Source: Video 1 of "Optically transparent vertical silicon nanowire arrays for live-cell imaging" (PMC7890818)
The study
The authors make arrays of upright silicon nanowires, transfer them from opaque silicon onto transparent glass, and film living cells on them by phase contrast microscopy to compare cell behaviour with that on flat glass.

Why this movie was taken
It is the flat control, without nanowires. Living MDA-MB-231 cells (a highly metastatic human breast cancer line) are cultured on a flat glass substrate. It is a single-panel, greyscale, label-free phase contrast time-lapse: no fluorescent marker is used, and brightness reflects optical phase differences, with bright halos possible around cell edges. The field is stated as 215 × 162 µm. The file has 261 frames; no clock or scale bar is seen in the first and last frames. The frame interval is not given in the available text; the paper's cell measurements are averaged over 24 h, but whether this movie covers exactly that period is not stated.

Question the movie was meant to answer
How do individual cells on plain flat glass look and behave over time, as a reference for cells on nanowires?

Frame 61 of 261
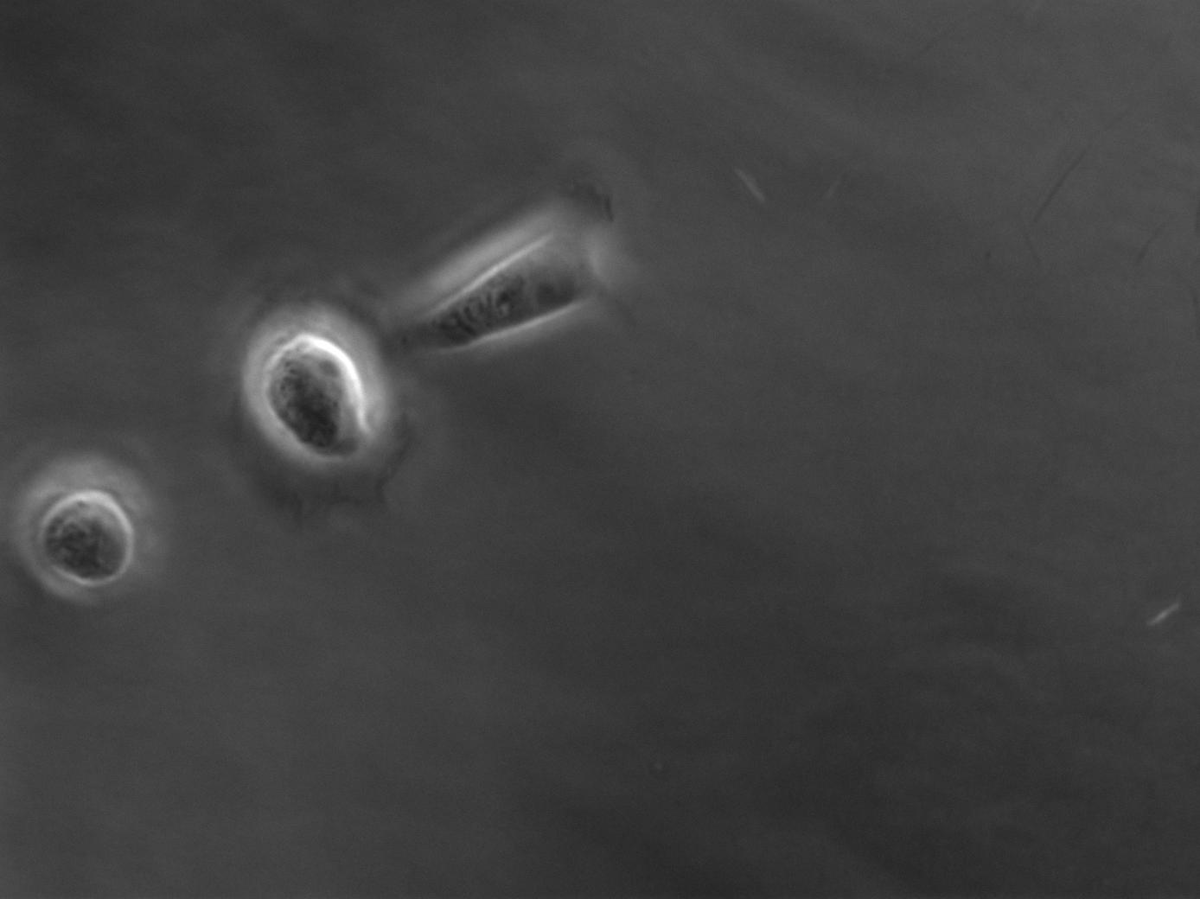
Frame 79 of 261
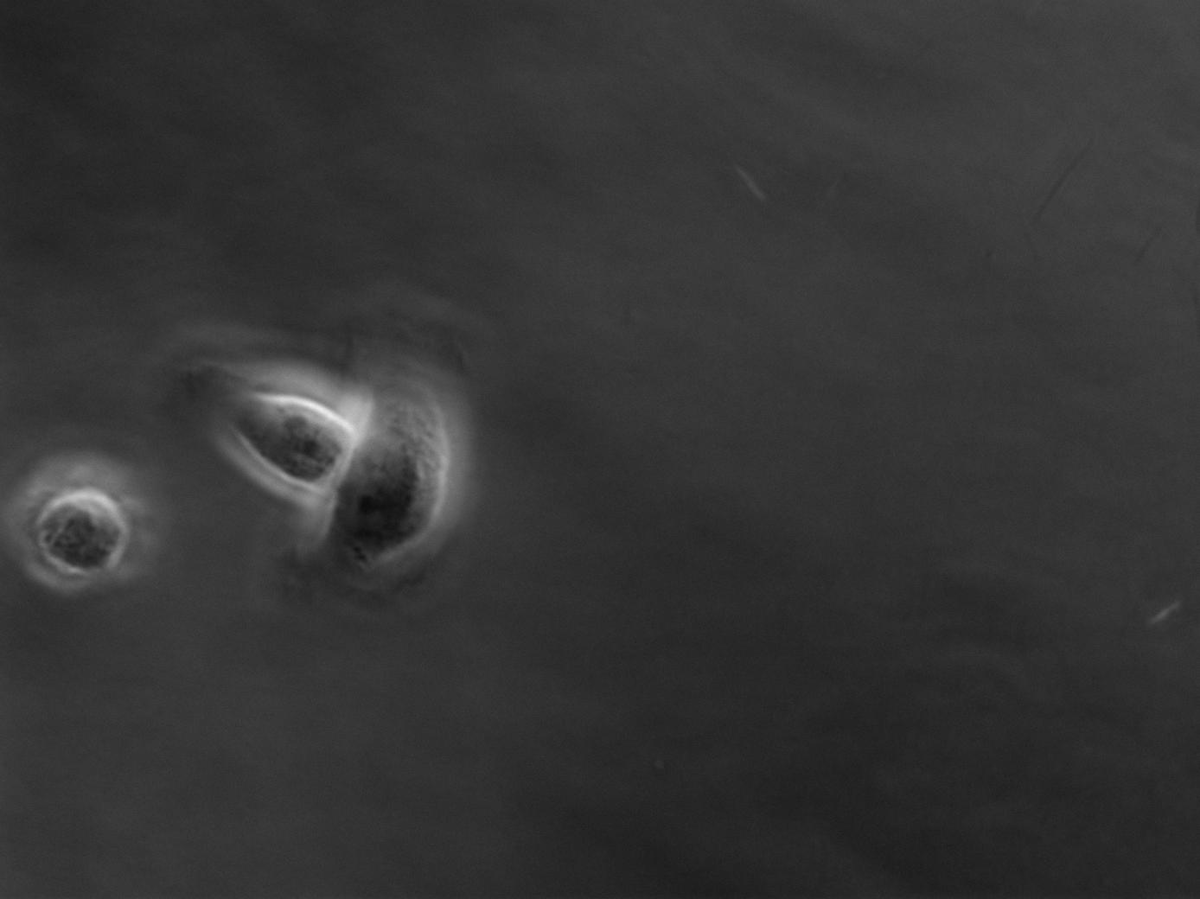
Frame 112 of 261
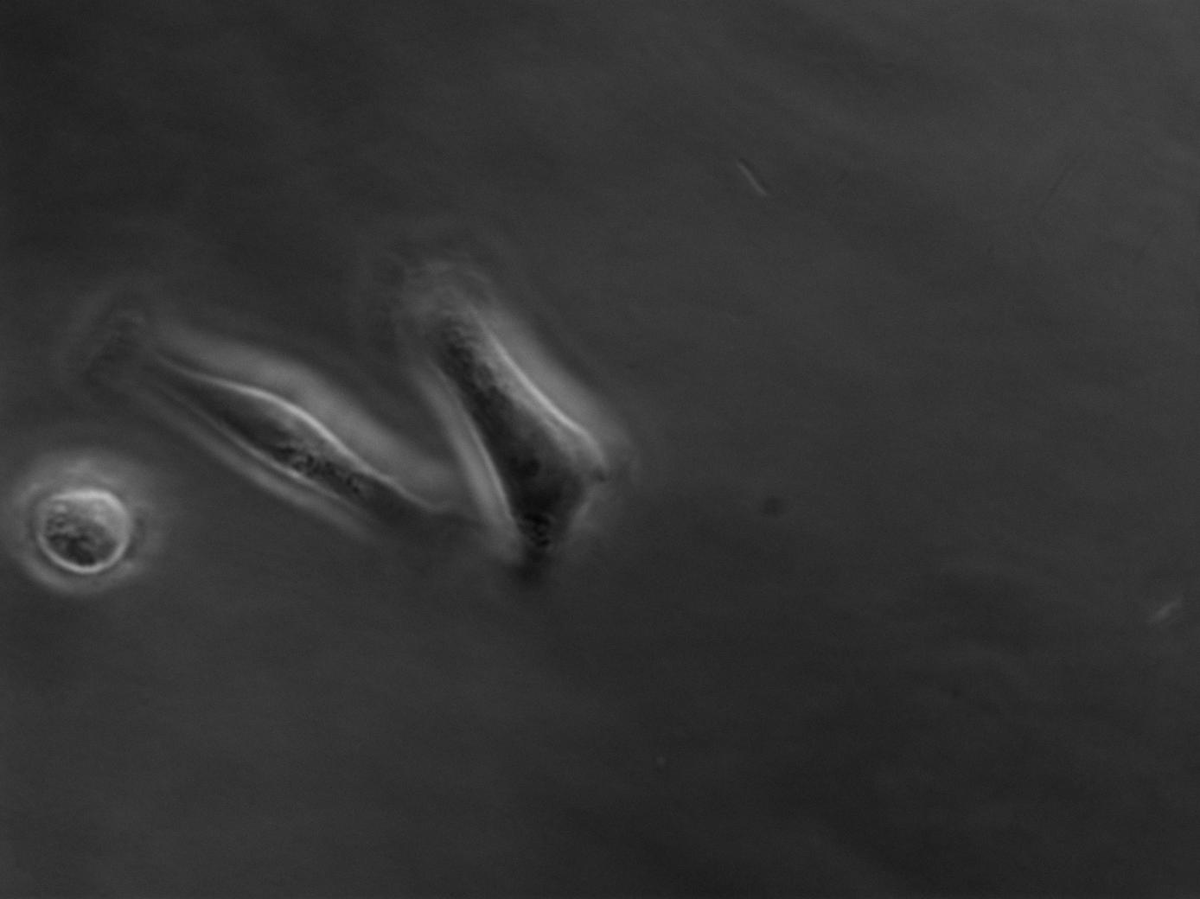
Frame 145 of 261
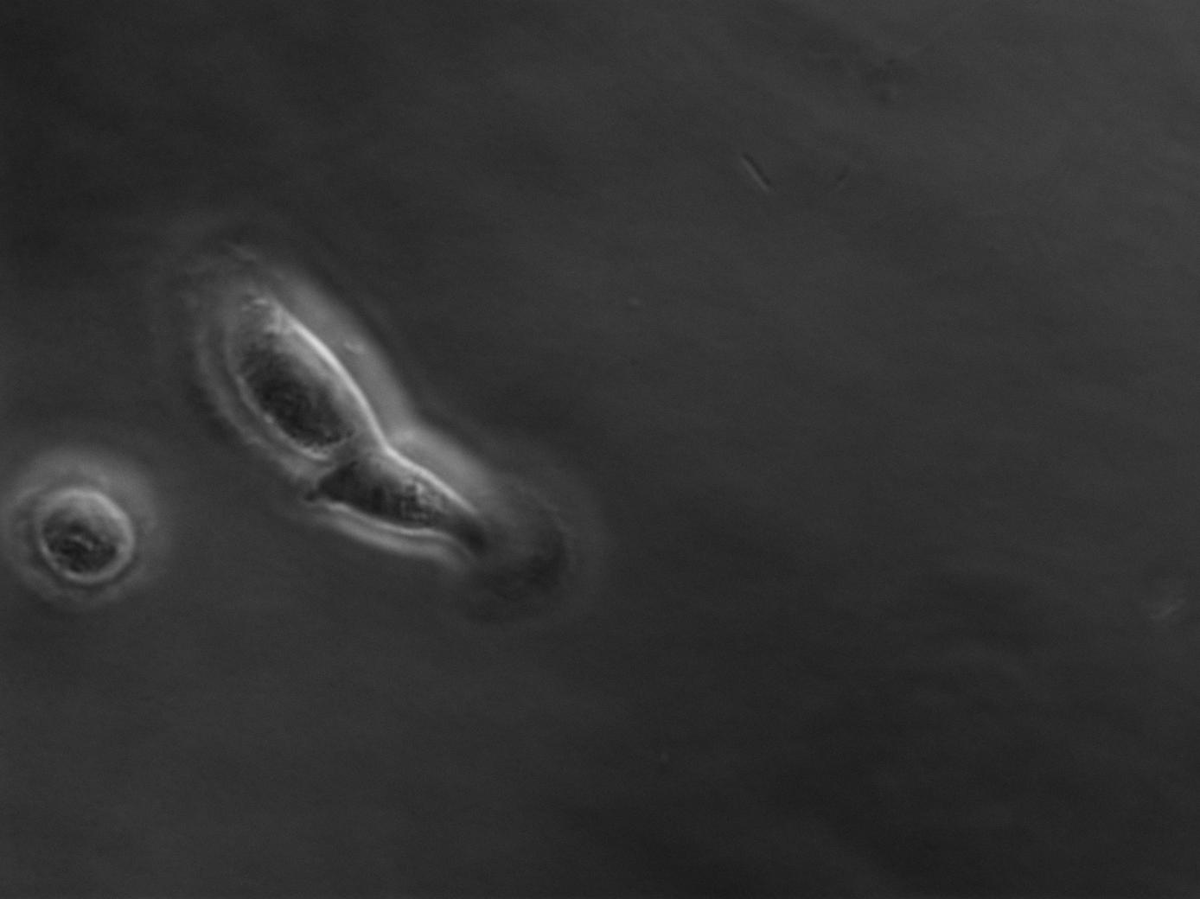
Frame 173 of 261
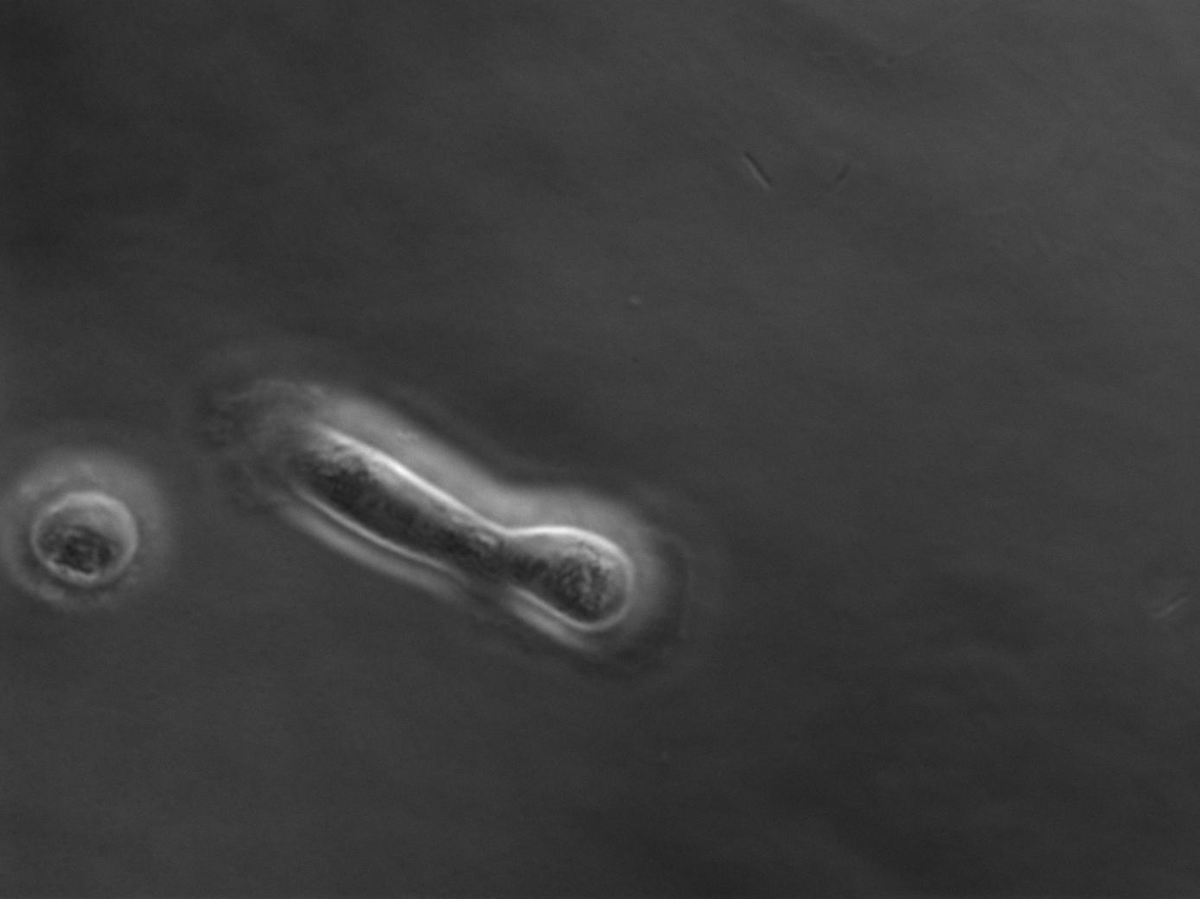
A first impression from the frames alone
The two-cell pair turns about one full revolution in a single direction on unconfined glass, and stops when the cells part. Seen: in the sampled frames, the smaller cell's bearing from the larger cell always advances counter-clockwise as displayed. It lies upper right at 61-67, upper left at 75-90, roughly level on the left at 105-112, lower left at 119, below at 134, lower right at 145-173, level on the right at 189, and upper right again at 194-203. This is about 360 degrees, while the pair's midpoint shifts by only tens of micrometres. After separation the bearing advances slightly to 214, then drifts back by 261, so the one-way turning does not outlast contact. The notes treat these as separate reversals and recoils and do not mention the turn. Established: persistent rotation of cell doublets is known, mainly for cells confined on adhesive islands or held by strong junctions. Inference: an unconfined pair from a line lacking classical cadherins may rotate through repeated brief contacts, recoil and re-protrusion. The turn is jerky, the largest step (67 to 75) is a recoil across the partner's flank, and the bodies are apart around 119, so chance accumulation in one pair remains possible.

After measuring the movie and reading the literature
Two touching cancer cells turn once around each other
On plain glass, one pair of breast cancer cells turned around each other by about a full circle in about 12 hours, in fits and starts; rotating pairs of this cell line were already described in 2021, and one pair cannot exclude chance.

The turn is real as a description of one pair (1 of 1 in Video 1); its cause is untested. Two MDA-MB-231 cells on flat glass meet at about frames 43-51 and part after frame 201. From 61 to 203 the small cell's bearing from the large one advances 371 degrees by hand and 367 by a hand-seeded tracker, counter-clockwise as displayed, with setbacks of at most 7-8 degrees. The tracker is no independent check: seeded once, it loses the cells at the frame 70-71 recoil. Frame-by-frame views settle that step, which goes the same way. The field is stable to about a pixel, and a still pair in Video 2, followed with the same tracker, spans 9.5 degrees. At 5 minutes per image the turn takes about 12 hours.

The first account needs narrowing. The motion comes in bursts: 23 of 142 intervals hold half of it. The small cell snaps across its partner's flank (71-79, +86 degrees), then the large cell rounds up and crawls past the stretched small one (112-135, +105). The large cell makes about three quarters of the turn, and the midpoint drifts 53 um. The bodies are apart at about 114-130, when about 68 degrees accrue; only about 297 belong to the remaining frames. Contact formation turned the other way (-25 degrees).

Chance remains a serious rival. Loosely tethered walkers reach this total in 0.05-1.65% of runs, and flipping 5-20-frame blocks gives P up to 0.007, but 30- and 47-frame blocks give 0.04 and 0.13. Without the gap, 30-frame blocks give 0.06. The pair was picked after viewing, so these are optimistic.

The source paper does not mention the turn. PMC8491951 does describe the behaviour: 57 doublets of this line in low-density, unconfined culture, almost invariably rotating by stretching and swapping. Our pair matches in one statistic: angular speed falls with stretch (r about -0.3; theirs -0.3). It is slow, 530-684 min per turn against 305 +/- 371. It disagrees in another: the two cells' directions correlate at about +0.1, not -0.2. That, the gap and the single turn lower my confidence that it is the same rotation to about 55%, with chance encounters at 38%.

In Video 2, on nanowires, neither of two trackable pairs made a full turn; a mobile one turned 36 degrees clockwise. What is left as new, a sense of turning kept across one brief separation, is a single event that a cell walking past its neighbour explains equally well.

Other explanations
1. Chance: two persistent walkers that stay close, or separate encounters and recoils adding up. FOR: few independent events; separation mid-turn; positive direction correlation; sign-flipping blocks of 30 and 47 frames gives P 0.04 and 0.13, and 30-frame blocks without 114-130 give 0.06. AGAINST: blocks of 5-20 frames give P <= 0.007 or <= 0.013 without 114-130; loosely tethered walkers with matched rms steps reach 367 deg in 0.05-1.65% of runs. All P values are optimistic because the pair was chosen after viewing. About 38%.
2. Tracking, drift or identity artefact. FOR: the once-seeded tracker fails at frames 70-71; blurred border at 157-178. AGAINST: stable scratches, cell size difference, frame views. About 3%.
3. Intrinsic handed turning of one cell. FOR: most of the turn is the large cell's, one way. AGAINST: PMC8491951 says isolated cells of this line do not rotate and reversals are common. Untested here. About 4%.

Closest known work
PMC8491951 (PLoS Comput Biol 2021; opened). Same: MDA-MB-231, low-density 2D culture, pairs formed by division or random encounter, almost invariably rotating by stretch-and-swap; |omega|-d correlation -0.3; common reversals; some pairs later separate; reproduced by a model with self-propulsion and adhesion. Differs: mean period 305 min against 530-684 here; direction correlation -0.2 against about +0.1 here; its pairs kept their integrity for at least 212 min, while here the bodies separate mid-turn; its pairs show little drift, this midpoint nets 53 um. Left as new: only the continued sense of turning across that one gap.
PMC10259515 (abstract only): zebrafish hair-cell pairs turn <=180 deg.
PMC7985374 (abstract only): MDA-MB-231 doublets in confinement.
Tanner 2012 and Camley 2014: seen only as references in PMC8491951, not opened.

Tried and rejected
Watershed segmentation lost the thin cell (NaN). The once-seeded tracker failed at the recoil, so an independent automatic total was not obtained. My earlier period of about 690 min used net angle; by the published definition it is 530-684 min. A check returned nothing and was rerun as checks. Turning needing contact: rejected as stated, since about 68 deg accrue with bodies apart. Stopping on parting: weak, because bearing is insensitive at larger separation and the large cell leaves the frame. Handedness: untestable with one pair and unknown mirroring. Video 2: the pair in frames 1-40 has unclear identities at 5-13; tracking of the upper-right daughters failed; the late pair was only viewed.

